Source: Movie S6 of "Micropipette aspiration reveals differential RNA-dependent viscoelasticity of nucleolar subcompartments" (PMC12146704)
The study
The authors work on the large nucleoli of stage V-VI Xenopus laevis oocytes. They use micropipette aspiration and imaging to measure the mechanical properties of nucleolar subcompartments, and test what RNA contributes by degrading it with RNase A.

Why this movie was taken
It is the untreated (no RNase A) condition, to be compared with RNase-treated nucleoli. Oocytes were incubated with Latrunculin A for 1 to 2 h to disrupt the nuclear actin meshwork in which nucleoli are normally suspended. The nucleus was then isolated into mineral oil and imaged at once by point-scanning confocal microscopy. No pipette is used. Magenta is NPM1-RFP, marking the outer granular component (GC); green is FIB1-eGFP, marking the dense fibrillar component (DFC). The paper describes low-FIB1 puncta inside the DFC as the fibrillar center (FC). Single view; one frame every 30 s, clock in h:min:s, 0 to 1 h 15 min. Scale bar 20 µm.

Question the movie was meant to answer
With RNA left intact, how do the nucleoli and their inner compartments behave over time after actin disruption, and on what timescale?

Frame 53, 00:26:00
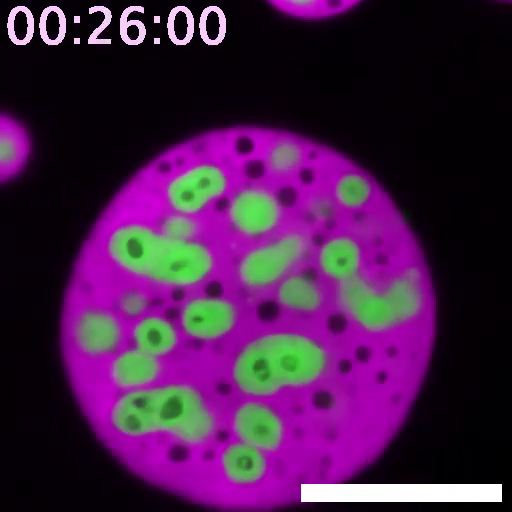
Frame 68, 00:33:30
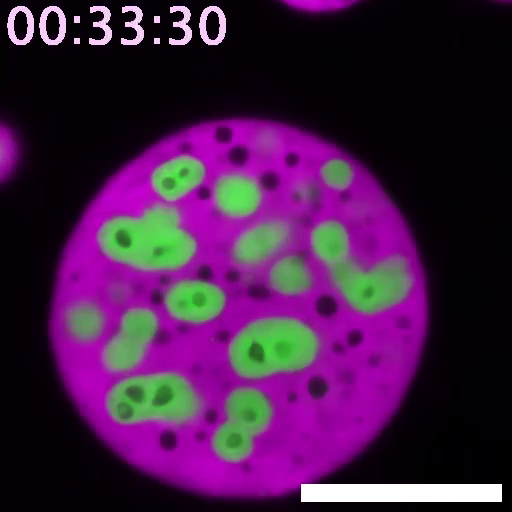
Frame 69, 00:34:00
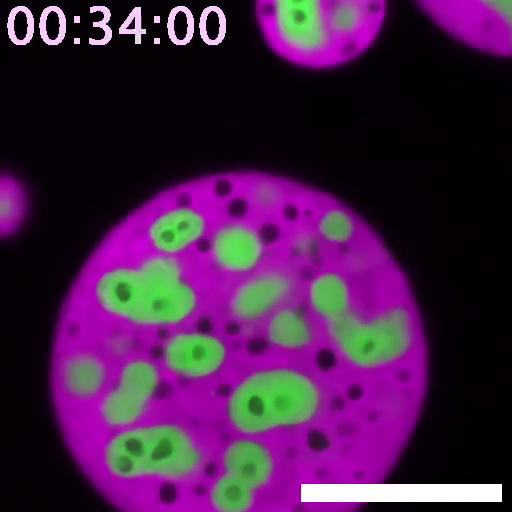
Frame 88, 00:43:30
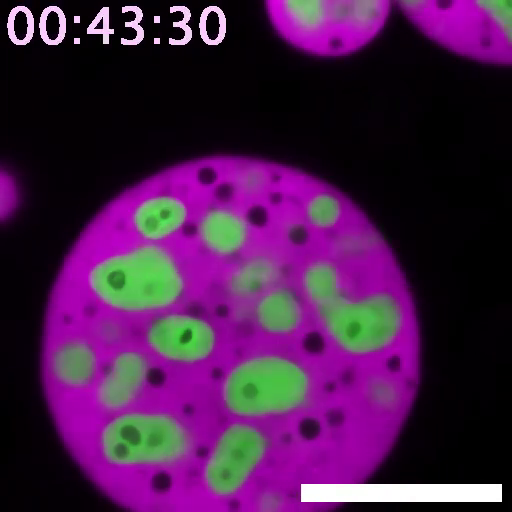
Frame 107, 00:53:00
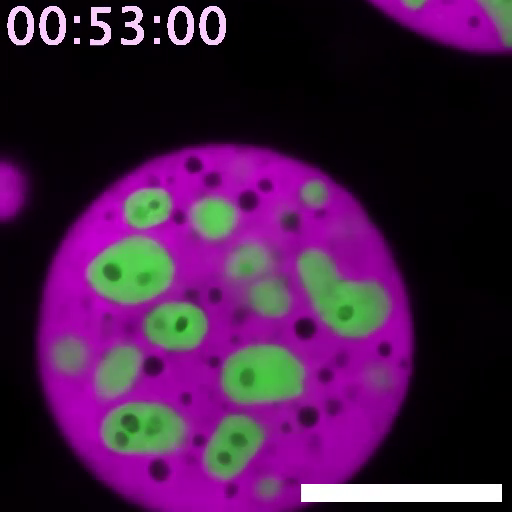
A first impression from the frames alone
FCs pooled in one DFC stop approaching and hold a gap. Seen: FC pairs come into one FIB1 shell but then keep separate outlines for tens of minutes. The lowest pair's spacing falls and then plateaus although its DFC keeps shortening, and the oval DFC's pair stays about 2 µm apart. Plain coarsening would be expected to reduce FC number. Inference: a repulsive or viscous DFC layer, active rDNA with nascent transcripts, or chromatin tethers may set a minimum gap. This could differ from ordinary slow drainage, because spacing stops while the host shape still changes.

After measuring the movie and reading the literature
Pooled nucleolar cores stay separate; common gap unsupported
When nucleoli fuse, the small cores in their shared inner layer stay separate for tens of minutes, but only one of seven followed pairs stopped approaching in a way that its shell's overall shape does not predict, and the pairs do not share a common gap.

Nucleoli are layered: small fibrillar centers (FCs) sit in a dense fibrillar shell (DFC) inside the granular component. Without actin, DFCs fuse over tens of minutes and each brings its own FCs. The first reader noticed that pooled FCs stay apart and proposed a held minimum gap.

Persistence is seen, with limits. I followed 7 FC pairs in 6 hosts of one nucleolus, in one optical plane. None visibly merged, but only 3 of 7 are resolved near the end; in the others an FC fades.

The plateau is real in one pair. In the lowest capsule FC distance fell from 3.4 to 2.3 µm and then held at 2.31±0.07 µm for 30 min while the DFC shortened by 8-9%. It begins at a refocus near frame 89, so depth remains a rival. The oval pair is steady because its host is steady. Three pairs keep closing more than host length and width predict.

A common gap is not supported. Edge gaps run from 0.33 to 0.88 µm between hosts, and absolute values depend on threshold.

What sets the distances? Predicting from host length and width fits 6 of 12 windows within 0.04 µm, but most of these change little, so this is a weak test. The late capsule ends 0.12-0.18 µm high; four windows in three hosts end low. I added a simulated fluid drop with tracers: it predicts approach faster than shortening. That matches the sign of the low windows, but goes against the late capsule, and it brings tracers far closer than FCs are observed. Simple fluid flow is therefore not sufficient; a partly solid DFC, as the paper measures by aspiration, would help. Diffusion at the paper's viscosity moves FCs only ~0.09 µm in 30 min, so separation, once flow stops, needs no repulsion. This is inference. RNA, transcription and chromatin were not tested for FCs here.

In the RNase movie one pair of dark clusters also stays ~12 µm apart for about a minute after fusion, while other inclusions touch in clumps: weak evidence in both directions.

The paper shows separate FCs in fused DFCs (Figs 1B, 4B, 4D) but measures only DFC shape. That FCs do not coalesce while rRNA is transcribed, and do when it is blocked, is published; the nearest is PMC10630424. New is one unexplained plateau in 1 of 7 pairs, worth a 3D repeat with transcription blocked. I score it low.

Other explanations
1. RNA brush or nascent-transcript barrier sets the gap: ~17%. For: late-capsule excess (+0.12 to +0.18 µm; larger against the fluid simulation); published theory of nascent RNA as surfactant and kinetic barrier to FC coalescence. Against: 1 of 7 pairs only; gaps differ from 0.33 to 0.88 µm; three pairs keep closing. Needed test, not run because no movie allows it: FC pairs in 3D with Pol I inhibition or RNase.
2. Chromatin or rDNA tethers: ~5%. DNA is not labelled; untested.
3. Projection and focus: ~18% as the main cause of the capsule plateau. For: one plane, refocus at f88-90 exactly where the plateau starts, one capsule FC section shrinking 1.88 to 1.47 µm², FCs fading elsewhere. Against: both capsule FCs visible for 60 frames and axis angle steady at 4 to 2°.
4. RNA is required for separation: weakly opposed. In S7 two dark clusters are ~13 µm apart at f46 and ~12.5 at f64 while the DFC rounds from 28.4 to 25.6 µm. One pair, ~1 min, larger DFC, FC identity unproven; and dark inclusions there do touch in irregular clumps, unlike S6, which is compatible with an RNA role at contact.

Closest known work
PMC10630424 (opened in passages), nearest: FCs do not coalesce or coarsen unless Pol I transcription is blocked; nascent pre-rRNA modelled as surfactant with a kinetic barrier. Same: separate FCs persist. Differs: theory and FC sizes, no FC pairs followed through DFC fusion in oocytes. What is left as new is only the distance record of 7 pairs, with one unexplained plateau.
PMC5708645 (opened): live UBF-GFP; FCs gather and fuse over hours under actinomycin D in human cells. 
PMC13743745 (opened): less nascent rRNA, FC-DFC units coalesce, U2OS cells. 
PMC13228488 (opened): actin loss coalesces zebrafish oocyte nucleoli; no FC spacing in the passages read. 
PMC12146704 (opened): the source.

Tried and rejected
My first draft said passive affine geometry explains most of the behaviour; withdrawn, because the good fits are mostly windows with little predicted change. Fluid-drop simulation: equal viscosity, point tracers, surface resampled; a sphere stays still (max speed 0.0015), but viscosity contrast, FC size and elasticity are absent, so it is a guide to sign, not a fit. Absolute edge gap as an arrest distance: rejected, threshold dependent. Log-log elasticity of d on L: too noisy outside the capsule. S7 nearest-neighbour gap: rejected, touching inclusions segment as one clump. Fall in detected FC number: not counted as merging or as proof against it. Ring-like FCs left aside.

